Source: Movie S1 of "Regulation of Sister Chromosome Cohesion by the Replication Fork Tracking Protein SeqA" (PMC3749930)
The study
The authors ask how long newly copied DNA stays together before the two sister copies separate, and what controls this. They compare mutants and cells overexpressing candidate proteins, counting and tracking fluorescently tagged chromosome loci.

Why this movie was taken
It is the control for time-lapse tracking of one locus, gln, on the right chromosome arm 130 kb from the replication origin. Cells carry a tetO array at gln, bound by a fluorescent TetR fusion, so each bright spot marks gln; copies closer than about 0.2 µm appear as one spot. The caption says YFP, while the methods describe TetR-mCherry for time-lapse; which was used here is unclear. These cells carry an empty vector, the control for a Topo IV overexpression plasmid. They grow on an agarose pad, in the time-lapse set-up described at 37 °C. Single greyscale fluorescence panel, one image every 3 min; no printed clock or scale bar.

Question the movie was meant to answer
How do the number, brightness and spacing of gln spots change over time in growing control cells?

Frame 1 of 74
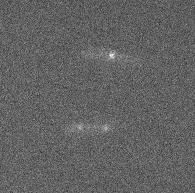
Two E. coli cells each carry a tetO array at gln, and TetR fusion bound there turns the locus into a spot, while unbound TetR probably gives the faint haze that roughly outlines each rod. Replication forks leave the origin in both directions and, at the usual speed of up to about 1 kb per second, should copy gln within a few minutes of initiation. In E. coli the new sisters do not part at once: they stay together for minutes, held at least partly by precatenanes, the intertwining of sister duplexes behind the fork, which Topo IV removes. A spot that brightens and then splits would therefore suggest copying, cohesion and separation. These empty-vector cells set the normal timing against which extra Topo IV can be judged.

The two cells seem to be at different stages. The lower one has already separated its gln copies, with two dimmer spots well apart along its length. The upper one holds a single brighter spot near the middle of its haze, which could be replicated sisters still cohered. One noisy frame cannot exclude an unreplicated locus with more TetR bound or in better focus; a later split without a new round of copying would favour cohesion.

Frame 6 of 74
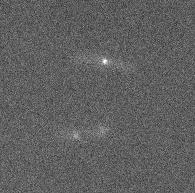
Neither cell changes its visible gln count over these 15 minutes. In the upper cell, gln remains one compact, bright spot near mid-cell in every frame. If the locus had already been copied, its sisters have stayed together for at least 15 minutes. That is plausible, because earlier E. coli work found that this origin-proximal part of the right arm separates unusually late, probably because linkages between the sisters persist there. However, the spot's brightness varies little beyond frame-to-frame noise and shows no doubling, so an unreplicated locus still fits too.

The lower cell's two gln copies keep roughly the same spacing along the rod and do not rejoin, which supports completed separation. Their small movements probably combine the cell's slight tilting with jiggling of the chromosome. One of them looks broader in the latest frame, but focus or noise could do that, so it is not yet evidence of renewed copying or splitting.

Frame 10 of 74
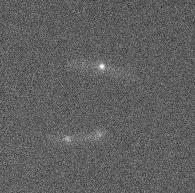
Neither cell starts a visible new round of gln separation in these 12 minutes. The upper cell still holds gln as one compact mid-cell spot, now 27 minutes into the movie. If it was copied before filming began, its sisters have stayed together at least that long, more than the 10 minutes or so reported for many E. coli loci but conceivable for this late-separating region. The upper rod's haze seems at least as long as the lower one's, so it is probably no younger, and its spot outshines either lower copy. Both hints favour cohered sisters, although TetR level or focus could also explain the brightness.

The lower cell's copies move slightly apart and back without a steady trend, as expected of separated loci jiggling on a constrained nucleoid. The copy that looked broad earlier was compact again 3 minutes later, so that broadening was probably not a split.

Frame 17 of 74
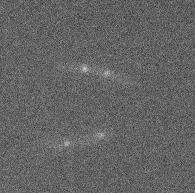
The upper cell has released its gln sisters. The locus stayed one compact mid-cell spot to 36 minutes, stretched along the rod at 39, and was two dimmer copies clearly apart by 42. They widened by about another third by 45 minutes and then held that spacing, on either side of mid-cell, without rejoining. Each copy looks roughly half as bright as the parent spot, which had brightened by only about a sixth since the start, with no doubling. This supports replicated, cohered sisters sharing that spot, probably for most or all of those 36 minutes, rather than a newly copied locus.

The split, complete within about two frames, is abrupt compared with the long wait. Earlier E. coli work described late-separating regions near the origin, including gln's, as held by linkages that let go suddenly. Topo IV removing the last precatenanes, with tension along the nucleoid pulling the sisters apart, would fit, but neither is visible here. The lower cell keeps two separated copies with fluctuating spacing and no new split.

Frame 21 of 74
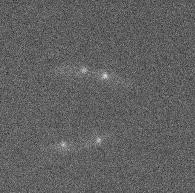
Both cells keep their gln sisters apart without starting another split, so the upper cell's loss of cohesion now looks lasting, 18 minutes after two copies were first clear. Its copies drift slightly further apart, then return by 60 minutes to about their 48-minute spacing. Separation therefore came as one quick step followed by a plateau, not a steady glide. This fits linked sisters springing apart when released, then moving with the bulk nucleoid, whose further segregation probably depends on continued replication and cell growth. The copies remain closer together than the lower cell's pair, which also fluctuates without net widening.

The brighter copy in the upper cell switches from one sister to the other as the first dims. Focus or noise could explain this exchange, so it is not good evidence that one sister has been copied again. It also shows why a single spot's brightness is a weak measure of gln copy number here.

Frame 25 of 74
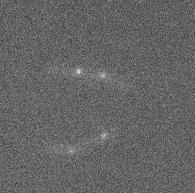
Both cells keep two separated gln copies through 72 minutes, with no new split and no rejoining. The upper cell's sisters have now been apart for 30 minutes, so fresh release of cohesion is not what limits them. Their spacing ends about a tenth wider than at 60 minutes, but most of that appeared in the first 3 minutes and then fluctuated, so steady segregation is still not shown.

The lower cell's copies widen until 66 minutes and then return almost to their starting spacing, as expected of tethered loci moving on a nucleoid. The line joining them becomes steeper, and the rod's haze tilts with it, so the growing cell is probably turning or bending and carrying its chromosomes along.

One upper sister becomes diffuse at 66 to 69 minutes, then compact and bright again at 72 minutes. That reversal suggests movement through focus rather than replication and splitting, and again argues against counting gln copies from brightness alone.

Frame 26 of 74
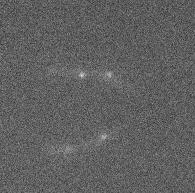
Both cells keep two gln copies at 75 minutes, with no clear new split. In the upper cell, both sisters shift the same way along the rod, the leading one further, so their spacing widens by about a tenth. The rod's faint haze and the lower cell's more compact copy hardly move, so stage drift is an unlikely cause. The shared shift probably reflects the nucleoid, or the part carrying both loci, moving within the cell. The extra widening is no larger than earlier fluctuations, so one 3-minute step does not yet show renewed segregation.

In the lower cell, one copy fades into a broad, weak patch while its sister stays compact. Replicated sisters starting to part could spread the signal, but two spots cannot be resolved, and earlier broadenings reversed within minutes. Movement out of focus therefore remains the simpler reading, and the locus itself is probably still there.

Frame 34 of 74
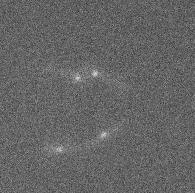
The upper cell is dividing between its two gln copies, so each daughter inherits one. Up to about 72 minutes its TetR haze ran unbroken through mid-cell; from about 78 to 90 minutes it thins there to roughly half, and by 96 to 99 the two halves no longer line up, one new end lying beside the other half. A septum is not seen directly, but offset free ends are hard to explain without one. The rod had lengthened by about half since filming began. The copies are furthest apart at 84 minutes and about half that by 99, when both lie near the division site. This is therefore unlikely to be renewed cohesion: daughters slipping past each other probably bring the loci together, with movement inside each daughter adding to it.

The lower cell's copies move further apart between 78 and 84 minutes and then hold about a quarter more spacing than at 75. This continues a slow trend: over the whole movie so far their spacing and their rod have both grown by about 80%, the loci staying a little under half a rod length apart, so they are carried apart with cell growth. Both copies blur at 93 minutes and are compact at 96, a focus change. Neither cell shows a new gln split.

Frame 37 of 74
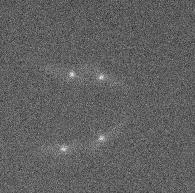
The upper cell's two halves now lie as separate, overlapping rods, each with one gln copy, so division rather than renewed sister contact explains the earlier approach. At 105 minutes a new end of one daughter can be seen running alongside the other. The two loci move apart again between 99 and 108 minutes, by about two-thirds overall, with the largest gain in the first 3 minutes, though they remain closer than at 84 minutes. Because each now sits in its own cell, this spacing mixes locus movement with daughters sliding and turning, and says little about linkage between sisters.

The lower cell seems to be following. Its haze is now thinnest midway between its two copies, and the rod bends there, as expected where a septum is closing. The copies shift inward and their spacing falls by about a sixth, a fluctuation on top of the long-term widening that accompanied growth; bending of the rod probably contributes. One upper copy dims at 105 minutes and recovers by 108, probably through focus. Neither cell shows a new gln split.

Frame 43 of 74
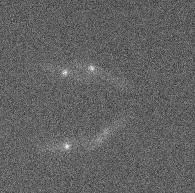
The lower cell's gln sisters begin to separate in one half as the cell itself divides. That copy was compact at 111 minutes, broadened at 114 and resolved into two dimmer spots along the rod at 117. It stayed two through 123, the sisters drawing closer, and by 126 is a faint smear, so recoil, focus loss or both may hide them. The rod is sharply bent with its thinnest haze between the halves, and by 120 to 126 minutes their ends begin to overlap side by side, so the halves are probably already two daughters.

The other half keeps a single bright gln spot. Both lower copies had brightened beforehand while the haze around them did not: the one that split by about a third from around 80 minutes, the other by more than half from about 108. That is what copying followed by cohesion would give, but it could also mean that the two were copied at different times.

One upper daughter's copy appears as two half-bright spots at 114 minutes and as one full-bright spot at 117. The shared brightness suggests copied sisters that parted briefly and rejoined. The spacing between the two upper daughters' loci narrows by about a fifth, then partly recovers.

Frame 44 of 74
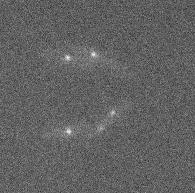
The lower daughter that split its gln keeps the sisters apart: at 129 minutes, two spots lie along the half that showed only a smear 3 minutes earlier. This strengthens the case for a real split, first resolved at 117 minutes, and makes focus loss the likelier cause of the smear, although brief recoil cannot be excluded. The sister nearer the division site is fainter and broader, probably because it lies at a different depth.

The other lower daughter's gln copy is still a single bright spot. If it has been copied, its sisters have stayed together at least 12 minutes longer than its sibling's. The two loci now appear to lie in separate daughter cells, so different release times need not mean that each chromosome in one cell is controlled separately; the siblings may simply have copied gln or released it at different times.

The upper daughters keep one compact copy each at nearly unchanged distance, with no new split. All the cells shift together, which is stage drift rather than chromosome movement.

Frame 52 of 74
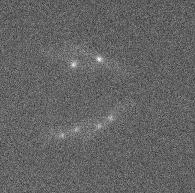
The second lower daughter has now released its gln sisters too, so the lower pair shows four copies, two in each. Its bright copy was single at 132 minutes and two dimmer spots at 135, and both persist to 153. The two spots at 135 together match the parent's brightness, which had been more than half again its early level since about 108 minutes. That favours sisters copied well before they parted. This release came about 18 minutes after the sibling's; the siblings brightened at different times as well, so unequal copying could account for the difference as well as unequal cohesion. The older pair has meanwhile moved about a quarter closer, so neither pair shows steady segregation.

One upper daughter's gln copy resolves into two dim spots at 138 minutes, draws together through 141 and 144, is single at 147, elongated at 150 and compact and bright at 153. Its sisters have probably been copied and parted briefly, with remaining links or nucleoid recoil bringing them back, though overlap in projection could hide a continuing separation. The other upper daughter's copy stays single.

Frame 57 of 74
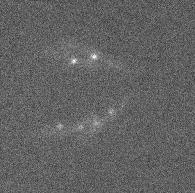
The lower daughters each keep two separated gln copies, while the daughters themselves slide alongside one another. Both sister pairs end about a third wider than at 153 minutes, but the whole row barely lengthens. The two inner copies come closer because the daughters' new ends now overlap, which shows as a broader haze where they meet, and not because loci meet inside one cell. The widening is uneven: one pair jumps out by 156 minutes and partly recoils, while the other fluctuates and widens mainly after 162. Longer tracking would be needed to call it steady segregation.

The upper daughters also lie side by side over much of their length, each with one gln spot. Those spots swing apart by 156 minutes, fall to roughly half that distance by 162, and end about a fifth closer than at 153. As they are in different cells, this reflects daughters shifting and loci moving within each, not sisters tugging on each other. Each spot is about twice as bright as any lower copy, as expected if it holds cohered sisters, including the one that briefly seemed to part, though focus could contribute.

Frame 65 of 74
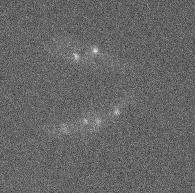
The lower daughters keep two gln copies each. Both sister pairs are wider from 180 minutes and end roughly a tenth wider than at 168, although the pair that peaks at 189 then recoils. The inner copies, one in each daughter, draw together to about four-fifths of their earlier distance, with one now lying across from the other instead of in line. That is what two cells growing past each other would produce, so it says nothing about sister contact. The outermost copy that turns diffuse at 192 minutes has probably left focus.

In the upper pair, the line joining the two gln spots swings by about 20° until 183 minutes and then largely returns, with little net change in distance. The daughters lie alongside each other, so they have probably shifted or turned relative to one another, with the loci moving inside them too. One copy broadens at 189 to 192 minutes but does not resolve into two. Each upper daughter, 150 minutes after the mother's sisters parted, still shows one bright spot near mid-cell, much as the mother did at the start. Long cohesion of copied sisters would fit, although late copying is not excluded.

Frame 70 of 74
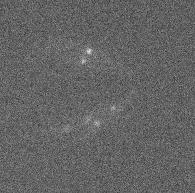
The upper daughters' gln loci come to lie almost side by side, because each sits near the middle of its own cell and the two cells lie alongside each other. After a brief widening to 195 minutes, the distance between the spots falls at every step to less than half that value by 207, nearly all of the loss being along the rods. The two loci are still resolved, and a boundary between daughters now separates them, so the approach is not a step back toward cohesion. Sliding of the daughters and movement of each locus toward its own mid-cell could both contribute, and the faint haze cannot apportion them. Each copy remains single, with no new split.

The lower daughters keep two gln copies each. Spacing within each sister pair fluctuates with little net change, while the two inner copies, in neighbouring daughters, close by about another fifth. The outermost copy that was diffuse at 192 minutes is compact by 198 and diffuse again at 207, which supports the focus explanation.

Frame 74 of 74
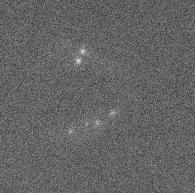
The two starting cells end at 219 minutes as two pairs of daughters: each lower daughter holds two separated gln copies and each upper daughter one bright copy, with no new split. In the lower daughters both sister pairs close by about a fifth to a quarter. One does so mostly between 210 and 213 minutes as its outer copy moves inward; the other widens briefly, then closes. Much of the widening since 153 minutes is thus lost, which weakens my idea that released sisters settle into separate parts of each nucleoid. The inner copies approach, then return to nearly their starting distance, probably as the neighbouring daughters shift. The two upper loci stay close but resolved, each in its own cell.

The daughters have come back near their mothers' starting states: the upper mother began with one bright mid-cell spot, the lower with two dimmer ones. In these control cells, separation is abrupt and mostly lasting, and the sister copies then pass to different daughters. Dense TetR binding on a tetO array can block replication outright when the repressor is overproduced (PMC4737137), so these long waits may not be wholly natural.

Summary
Replication forks copy gln, and linkages, probably including precatenanes that Topo IV removes, can hold the new sisters together before they part. TetR bound to the tetO array shows where gln is, while faint unbound TetR outlines each cell.

At 0 min the upper cell had one bright mid-cell gln spot and the lower cell two dimmer, separated copies. The upper spot stayed compact to 36 min, stretched at 39 and was two copies by 42. The haze then broke at mid-cell, at about 78 to 90 min in the upper cell and 90 to 110 in the lower, and the halves slid past each other, so both cells divided and shared out their gln copies. In the lower daughters, one copy split by 117 min and the other by 135, giving two copies in each. The upper daughters kept one bright copy each, apart from brief partings. Because those daughters came to lie alongside each other, their two loci ended almost side by side; this was not renewed cohesion.

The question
The movie answers this partly. Spot number rises in abrupt steps: one to two in the upper cell (39 to 42 min, frames 14 to 15), and two to three to four in the lower cell and its daughters (117 min, frame 40; 135 min, frame 46). At each split the two new spots share roughly the parent's brightness. The lower copies had brightened by a third to more than half about 27 to 37 min before they split, while the haze did not, which suggests copying followed by cohesion; the upper parent was bright from the start. Before division, spacing in the lower cell grew by about 80% in step with its rod (frames 1 to 35), with fluctuations on top. After division, spacing within new sister pairs wandered, and distances between daughters reflect the cells' own movement. The duration of cohesion stays uncertain because copying is not directly visible. Two starting cells cannot define normal timing. The companion Topo IV overexpression movie, described by its caption as slow separation, shows one cell whose spot is broad and unsteady before two copies last.

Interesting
1. Two gln copies from one mother split 18 min apart, in what were by then probably separate daughters. The siblings may have copied gln at different times, as their brightening suggests, or released it at different times. The gap is clear, its cause uncertain. Tracking a replisome marker with gln in many cells would separate late copying from long cohesion.

2. Each upper daughter's gln copy was brighter than any lower daughter's, and each seemed to double and rejoin: one at 114 min, the other from 138 to 144 min. Copied sisters may part briefly while links still hold them. I am moderately confident of the partings, less of the cause. Faster, three-dimensional imaging would exclude overlap and focus.

3. Neither upper daughter made a lasting split in the roughly 130 min after division, whereas both lower daughters did within about 40 min. The upper daughters may have kept sisters cohered, or been slowed by illumination or dense TetR binding. Weaker TetR binding, less light and phase-contrast images of growth and septa would help.

